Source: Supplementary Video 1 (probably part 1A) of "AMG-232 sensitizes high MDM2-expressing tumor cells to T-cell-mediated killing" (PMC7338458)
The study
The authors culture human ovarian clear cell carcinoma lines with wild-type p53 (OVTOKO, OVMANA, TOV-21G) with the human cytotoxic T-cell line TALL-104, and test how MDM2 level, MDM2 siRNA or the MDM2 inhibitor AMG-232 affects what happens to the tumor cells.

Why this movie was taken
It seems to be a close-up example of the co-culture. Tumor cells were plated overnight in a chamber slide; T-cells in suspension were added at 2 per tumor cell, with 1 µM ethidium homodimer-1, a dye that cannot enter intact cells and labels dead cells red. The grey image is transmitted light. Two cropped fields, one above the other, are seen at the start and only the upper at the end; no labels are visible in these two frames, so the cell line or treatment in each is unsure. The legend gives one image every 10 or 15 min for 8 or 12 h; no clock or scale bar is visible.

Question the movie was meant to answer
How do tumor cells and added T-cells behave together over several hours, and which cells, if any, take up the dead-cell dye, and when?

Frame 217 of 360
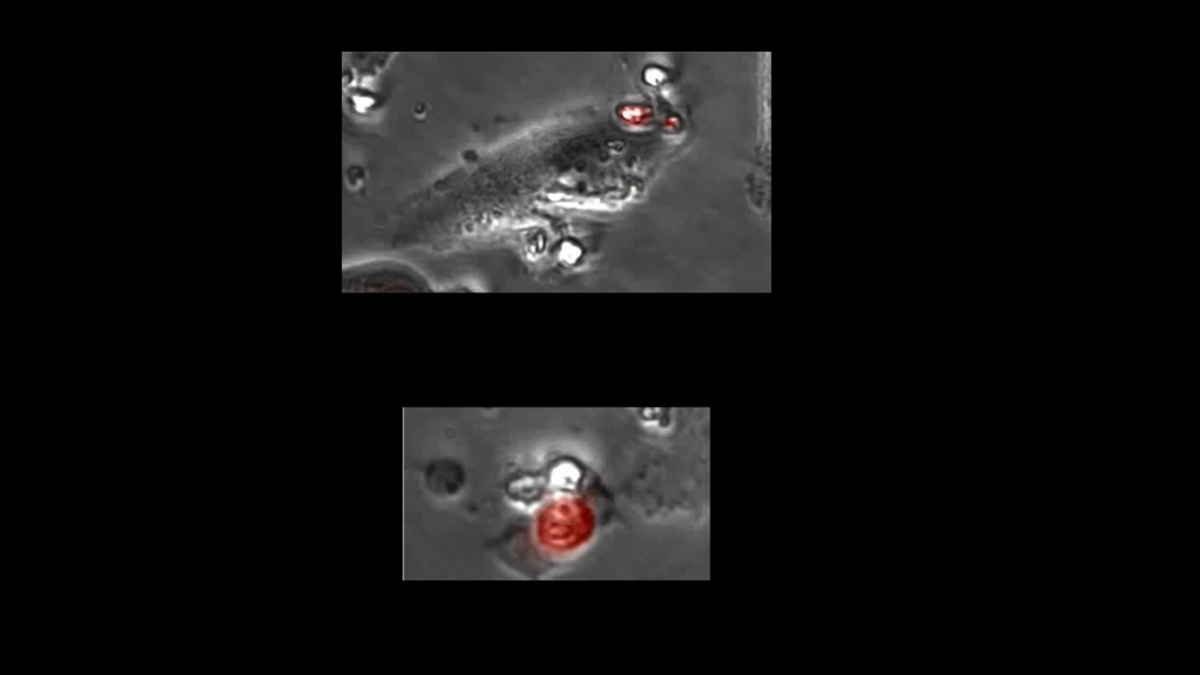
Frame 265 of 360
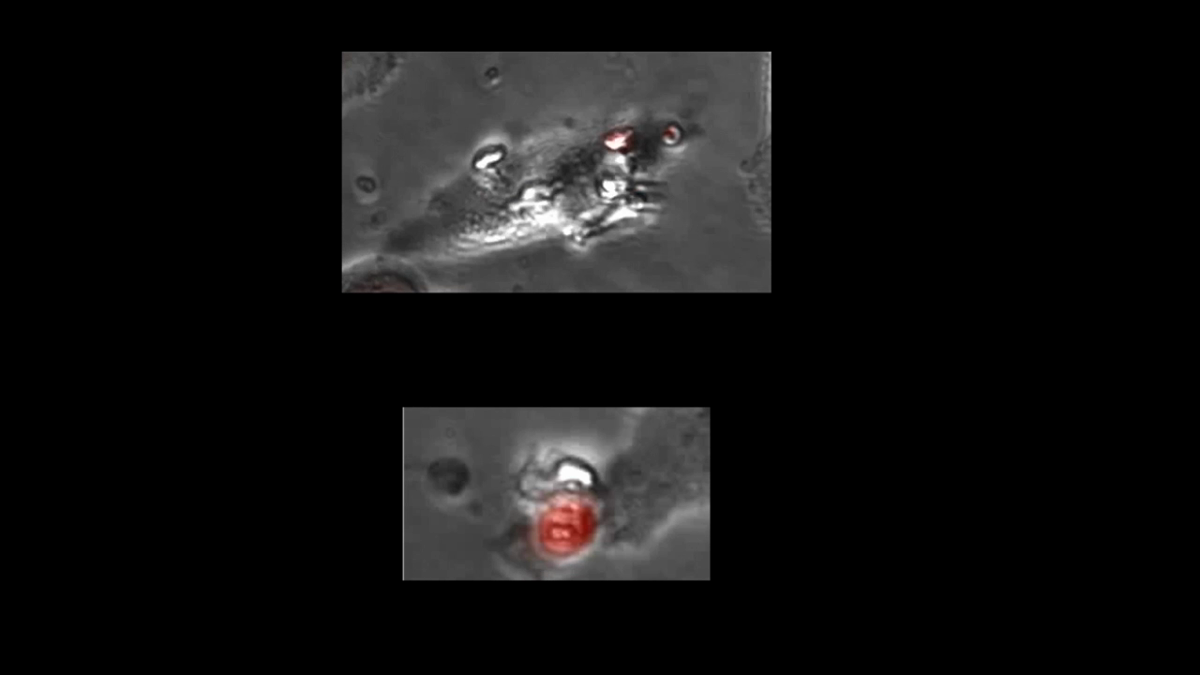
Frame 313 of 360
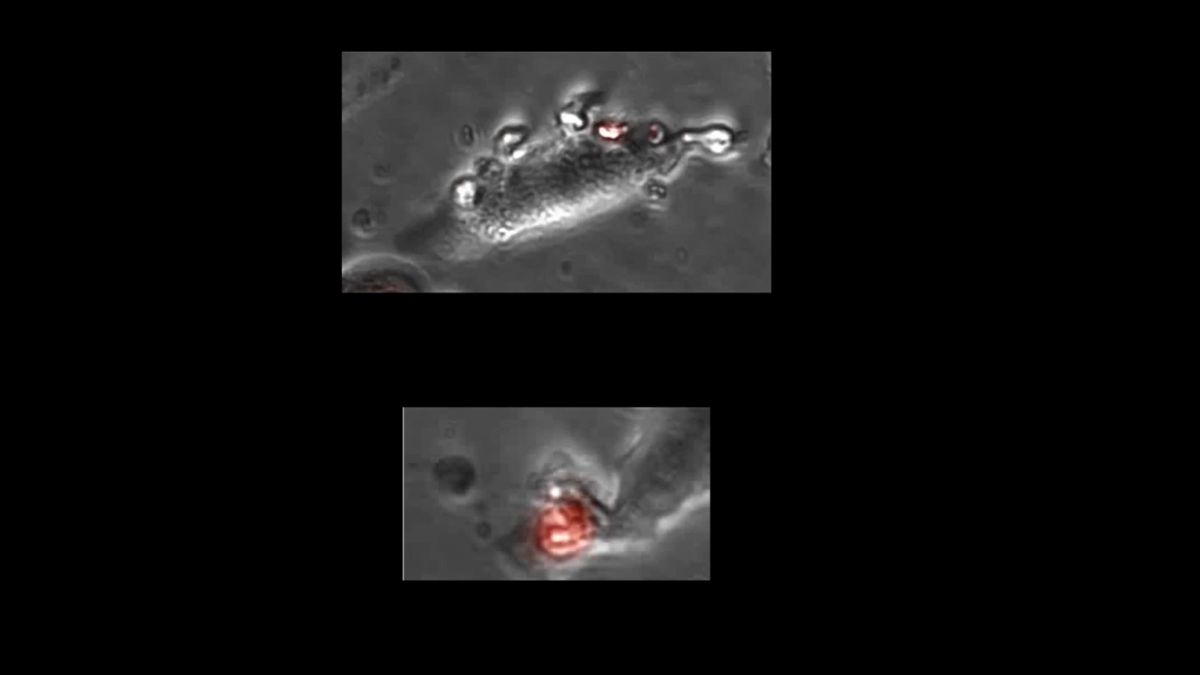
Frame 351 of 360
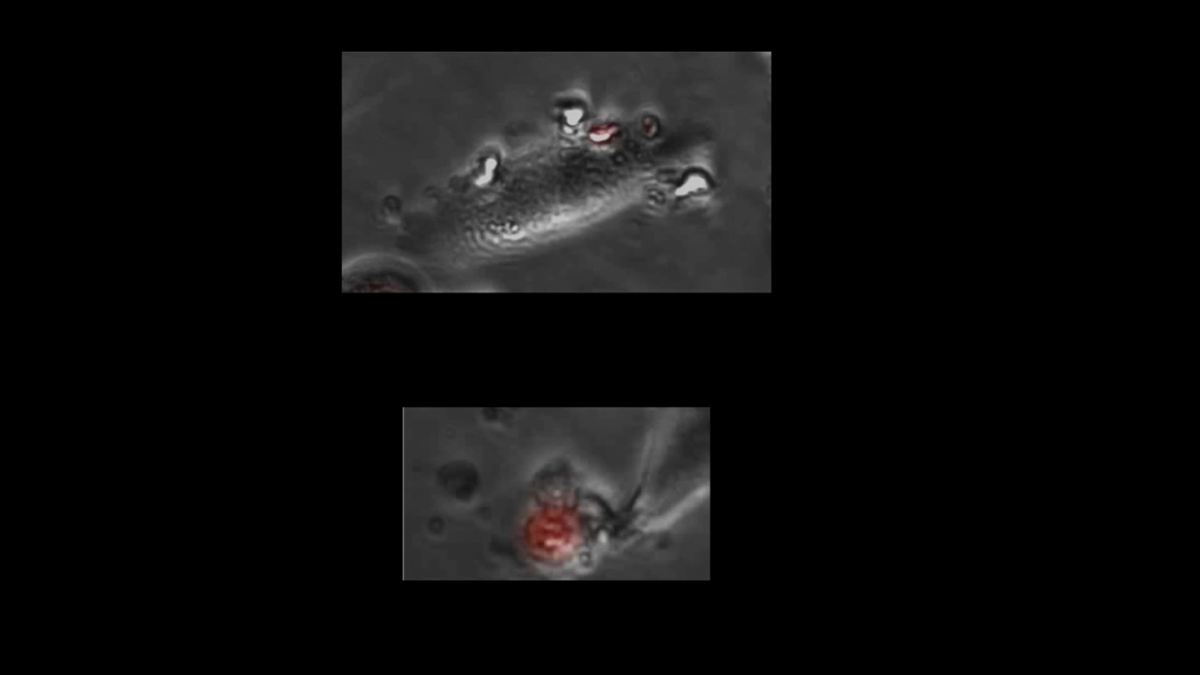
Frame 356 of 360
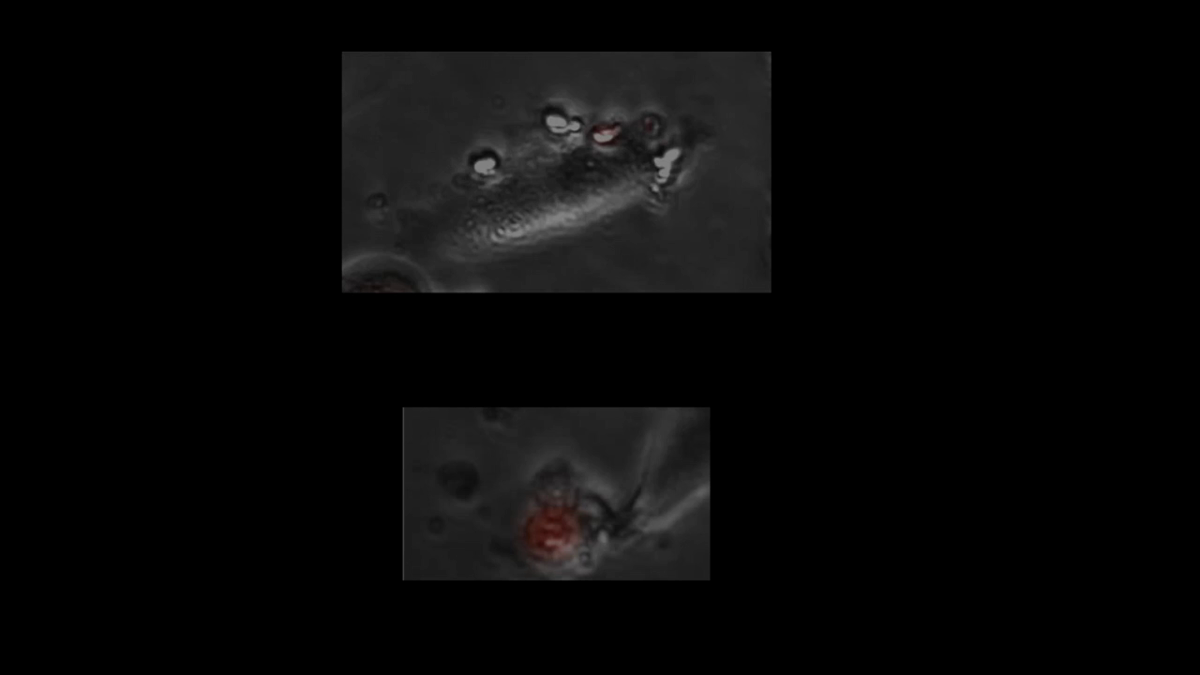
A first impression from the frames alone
T-cells stay on the corpse although an unlabelled, probably living tumor cell comes within reach. Seen: unlabelled, reshaping T-cell bodies remain on the corpse for hours after dye entry. A granular cell appears at the side by about 175-185, reaches the corpse by about 236-265 and excludes dye to the end. No T-cell is clearly seen transferring to it. Inference: a lysed corpse that keeps its adhesion ligands could act as a decoy that occupies killers and shields the next target. My notes treated persistence on the corpse and the neighbour's survival separately. Turnover of T-cells and exhaustion of their granules are alternatives.

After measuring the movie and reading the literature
Killer T-cells linger on a dead tumor cell
On the one dead tumor cell in this film, T-cells stay for about 40 images after it dies while an unstained tumor cell moves up beside it, but they are not clearly seen to the end, and in a sister movie the T-cell leaves its dead target for a neighbor, so nothing here shows that the corpse acts as a decoy.

A killer T-cell normally has to let go of its victim before it can kill again. The first reader saw T-cells staying on a dead TOV-21G cell while an unstained tumor cell moved up beside it, and proposed that the corpse is a decoy. That claim needs single-cell tracks and a comparison of neighbors with and without a corpse. Neither can be had here: one corpse, one neighbor, no individual color.

The core sighting is real. The target takes up dye at about frames 20-26. At least one reshaping T-cell-like body is on it in 40 of 40 images from 26 to 262, and a second place is brightly filled in 34 of 40. A granular cell enters by 117-172, touches the corpse by 226-262, and shows no red in its measured region, by a measure that readily finds the corpse.

Two parts fail. In the reader's window, clear T-cell bodies are present in 15 of 30 images, are ambiguous in 8, and no bright body is seen in 7. Their bright area falls abruptly at 304-316, from 1,813 to 552 pixels. Focus drifts throughout, so late absence is not secure either; and a dark body then joins corpse and neighbor, so transfer is undecided. Occupancy is not fixed: around 117-166 a body appears to leave and the place is refilled.

The decoy reading is not supported. Crawling T-cells pass the corpse, one after about 4 images at its side. A T-cell-like body sits at the neighbor's own margin at about 147-238 without dye entry, so the neighbor was not out of reach. In Video 1A one T-cell stays 21 images on its red victim, then leaves for the adjacent tumor cell, and the corpse stays bare; the visible part of that neighbor also stays unstained. A second body beside that corpse turns red while the T-cell is still on it, although its identity is unsure. The other two movies cannot test this.

The simplest account is slow, variable detachment with a neighbor not killed in the time filmed. This is inferred from two corpses; retention here is about twice that in Video 1A, and the mechanism is untested.

The paper reports only end-point ratios; its text, both figures and legends say nothing of contact after death. Lingering on dead targets at the cost of later engagements is published: only 60% of untreated NK cells detached from lysed targets, and a drug that holds human CTLs on the first target raises LFA-1 at the synapse and impairs serial killing. I found no test of corpses as decoys, and this movie is not one.

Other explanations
1. Corpse decoy that shields the neighbor, about 5%. For: long retention and an unstained neighbor coincide in 1 field. Against: passing T-cells move on; one sits at the neighbor anyway; release in MOESM3; and in MOESM3 a second body left of the corpse, with a T-cell-like body beside it, passes the red threshold from frame 181 while the T-cell is still on the corpse (whether that red body is a tumor cell or a T-cell is unsure).
2. T-cells spent or dying on the corpse, about 10%. For: bodies shrink and lose contrast after 262. Against: they reshape for 40 images; no separate red body seen at their place; no granule marker.
3. Neighbor resistant, or contact too short (16-22 images). Not separable from the best explanation.
Overlapping, not exclusive, on the late frames only:
4. A T-cell moves onto or bridges to the neighbor at 304-351 (about 35%). For: dark elongated body at its margin. Against: could be a tumor retraction fiber or debris.
5. Late fading is focus (about 30% as sole cause). For: static speck loses about 30% of its sharpness from 184 to 286 and nearly half by 351. Against: the fall at 304-316 is sudden while sharpness goes only 0.061 to 0.056; gradient at the neighbor rises.

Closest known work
Nearest: PMC6122987 (Srpan 2018; opened at passages). NK cells on rituximab-coated Daudi: 60 +/- 14% detached from lysed targets untreated, 20 +/- 9% with a shedding inhibitor; an inhibitor-treated cell stayed on a dead target to 480 min; with shedding inhibited, fewer cells engaged three or more targets. Same: hours on a corpse and fewer later engagements. Differs: NK, antibody-driven, individual cells followed.
PMC4979520 (WF-10; opened at passages): human CTLs normally move from one apoptotic target to the next; WF-10 holds them, with more LFA-1 at the synapse, and impairs attachment to a second target. Differs: drug-induced.
PMC8410835 (opened at passages): >95% of CTL contacts in vivo were short and nonlethal and most deaths followed several contacts. Bears on an unkilled neighbor, not on corpses.
Abstracts only: PMC5059872, PMC7614748, PMC1828617.
Left as new: only an anecdote in TALL-104 / TOV-21G cells (n = 1). No test of corpses as decoys was found; the search covers open titles and abstracts only.

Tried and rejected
Automatic count of T-cells on the corpse: bodies touch, so bright-pixel area per place was used; halo and focus contaminate it. Speck sharpness before frame 122 is spoiled by the label line, so only 122 onward is used. The MOESM3 tracker split the T-cell into two bright caps; departure was read from both caps moving together and from the pictures. Dwell times in MOESM4: too crowded. First crop missed the top of the field, corrected in a check. Conversion to hours: interval not given.

